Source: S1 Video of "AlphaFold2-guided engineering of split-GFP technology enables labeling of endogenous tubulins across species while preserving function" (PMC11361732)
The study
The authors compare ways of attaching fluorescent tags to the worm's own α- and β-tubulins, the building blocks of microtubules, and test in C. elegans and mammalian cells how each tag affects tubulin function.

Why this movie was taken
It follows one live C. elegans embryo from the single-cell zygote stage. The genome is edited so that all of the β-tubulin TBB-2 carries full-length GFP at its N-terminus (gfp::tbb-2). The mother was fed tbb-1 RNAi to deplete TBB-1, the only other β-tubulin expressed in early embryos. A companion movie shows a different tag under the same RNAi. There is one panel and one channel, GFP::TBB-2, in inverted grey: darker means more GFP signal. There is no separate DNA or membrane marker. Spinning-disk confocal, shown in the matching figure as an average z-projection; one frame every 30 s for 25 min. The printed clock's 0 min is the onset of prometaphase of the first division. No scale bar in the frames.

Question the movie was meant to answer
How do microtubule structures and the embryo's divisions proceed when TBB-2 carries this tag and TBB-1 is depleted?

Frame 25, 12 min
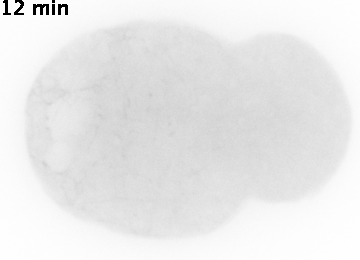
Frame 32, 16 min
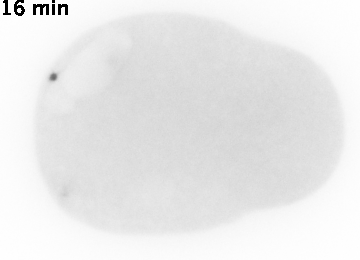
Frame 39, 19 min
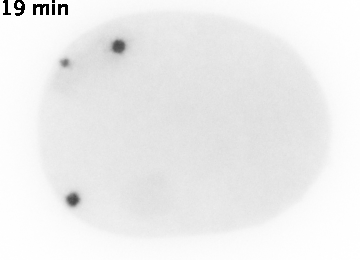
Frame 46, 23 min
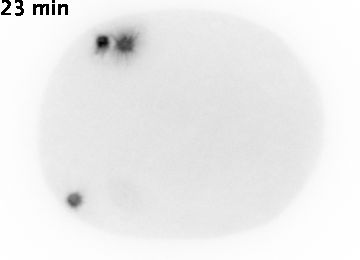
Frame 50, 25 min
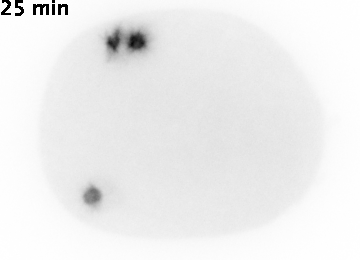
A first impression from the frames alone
An isolated mitotic centrosome stays a tubulin-dense ball with almost no fibres. Seen: this centrosome is dense and round from 16 min and shows only a very short fringe, while the two beside the former nuclear cluster sprout clear fibres from about 21 min. It broadens and its core pales late on. Established: mitotic centrosome material can concentrate soluble tubulin. Inference: much of this signal may be tubulin held in the pericentriolar material rather than polymer, so tubulin recruitment and microtubule outgrowth may be separable here, with outgrowth needing nearby chromosomes. Comparing centrosomes within one cytoplasm controls for tubulin dose.

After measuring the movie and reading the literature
A tubulin-filled centrosome that hardly grows fibres
In one worm embryo with poorly working tagged tubulin, one of three visible centrosomes filled with tubulin but kept only a short fringe while the other two, paired beside broken-down nuclei in the same cytoplasm, grew clear fibres; the cause is untested.

What cannot be tested comes first. There is one embryo, and no marker for chromosomes, nucleation, plus ends or soluble tubulin. The direction test that could be run did not support a nuclear cause.

The embryo failed cytokinesis and entered a second mitosis as one cell with several nuclei. Of three visible centrosomes, one (A) lies near the lower left cortex. It is a real, sharply bounded, tubulin-dense ball. Its fringe stays at 4.5-5.5 px in 16 of 16 frames, 34-49, while both others end at about 10.5-12 px; the same code gives 8-10 px in the first mitosis and 8-12.5 in 11 of 12 readings of the functional-tag embryo. A's total signal doubles and then holds while it swells and dims, so it is not starved of tubulin. Some short polymer is probably present.

The contrast is shorter than first claimed. Until frame 41 the rims of all three are equally smooth; B's apparently longer reach there is haze. Fibres are securely different only from frames 44-45, about three minutes before the end.

'Isolated from chromosomes' needs correction. A second nucleus sits about 70-90 px away, breaks down within about a minute of the upper cluster, and its tubulin-rich region drifts to A by frames 49-50. Tubulin enrichment in such regions is established. If nuclear contents permit outgrowth, A should then sprout toward them. Its fringe does lengthen at frame 50, but in that frame alone, and least toward the disc: 5.0 px against 6.5 at the sides. The disc raises the background, so this is weak evidence, but it counts against.

What still favours nuclear contents is that C touches an intact nucleus without fibres and sprouts only after breakdown. Yet B and C also approach one another as fibres appear, so a partner pole would fit too. A may simply lag: the excess delay is 1.5-2 minutes. Centrosome age, cortical position and focal depth remain. Tomography found no nucleation at C. elegans chromosomes, and centrosomes in enucleated embryos are active with normal tubulin.

Whether the ball holds soluble tubulin or short microtubules cannot be told; both are published, so the ball itself is ordinary. The source paper prints it in Fig 2E and reports failed spindles without comparing centrosomes. What is left is a contrast of one centrosome against two in one embryo, which I did not find described: a modest lead with an untested cause.

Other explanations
1. Timing, about 15%. Upper breakdown f37-38 to secure fibres f44-45 is about 7 frames; lower breakdown f38-39 predicts A at f45-46. A is still short at f49, an excess of only 1.5-2 min, and may be starting at f50.
2. Intrinsic difference (age, gamma-tubulin, SPD-5), about 15%. A brightens first of the large ones. Against: C, the smallest, sprouts well. No marker.
3. A partner pole is needed, about 10%. B and C approach from about 64 px (f37) to 40 (f44) and 23 (f46; positions) as fibres appear; A has no visible partner. Not separable from nuclear closeness here.
4. Cortical position, about 10%. A leaves the edge at f48-50, just when its fringe changes. Against: inward rays of A had room and stayed short; C began near the edge too.
5. Focus or average projection, about 10%. Limited depth is likely (abrupt intensity changes; average projection). Against: A is sharply bounded for 18 frames, while B, C and S2 show in-plane fibres.
Separate and undecided: soluble tubulin or dense short microtubules in the ball. Both are published. A's 4.5-5 px fringe exceeds C's 2-3 px blur halo, so some short polymer is probable.

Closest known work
Nearest opened: PMC13380966 (passages): C. elegans centrosomes carry dense short pericentrosomal microtubules, possibly held in by the centriculum, and it cites tenfold soluble tubulin (Baumgart 2019) and SPD-5 condensates that concentrate tubulin (Woodruff 2017). Same: a tubulin-dense body whose polymer mostly does not extend. Left as new: three centrosomes in one cytoplasm differing in outgrowth, in one embryo.
PMC6891098 (Baumgart 2019): tried, not available.
PMC11222656 (passages): tubulin concentrates in the nuclear volume at breakdown and cites this for C. elegans mitosis; explains the dark discs. No isolated centrosome.
PMC10627822 (passages): centrosomes in enucleated C. elegans embryos still space apart by dynein-dependent pulling, so they are not inert with normal tubulin; fringe not compared with chromosome-bound centrosomes in passages read.
PMC5437269 (passages): microtubules grow from centrosomes, none found nucleating at chromosomes.
PMC317275 (abstract only): Drosophila spermatocytes with centrosomes kept from the nuclear region.

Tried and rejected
Sector-mean fringe is blunt: the f39-40 values of A and B overlap (A 4-9%, B 7-11%), which agrees with the texture test that no fibre difference existed yet. Disc tracking failed in checks and was redone in a check, so a check's toward-nucleus direction is unreliable; a check repeated it with the better track and again found no lengthening toward the disc. Rejected: saturation; bleaching as sole cause (B and C brighten); 'no nucleus near A'; a clear hollow centre. Withdrawn from my first version: that A's late change supports the nuclear explanation, and that B was already more fibrous at f37-41.

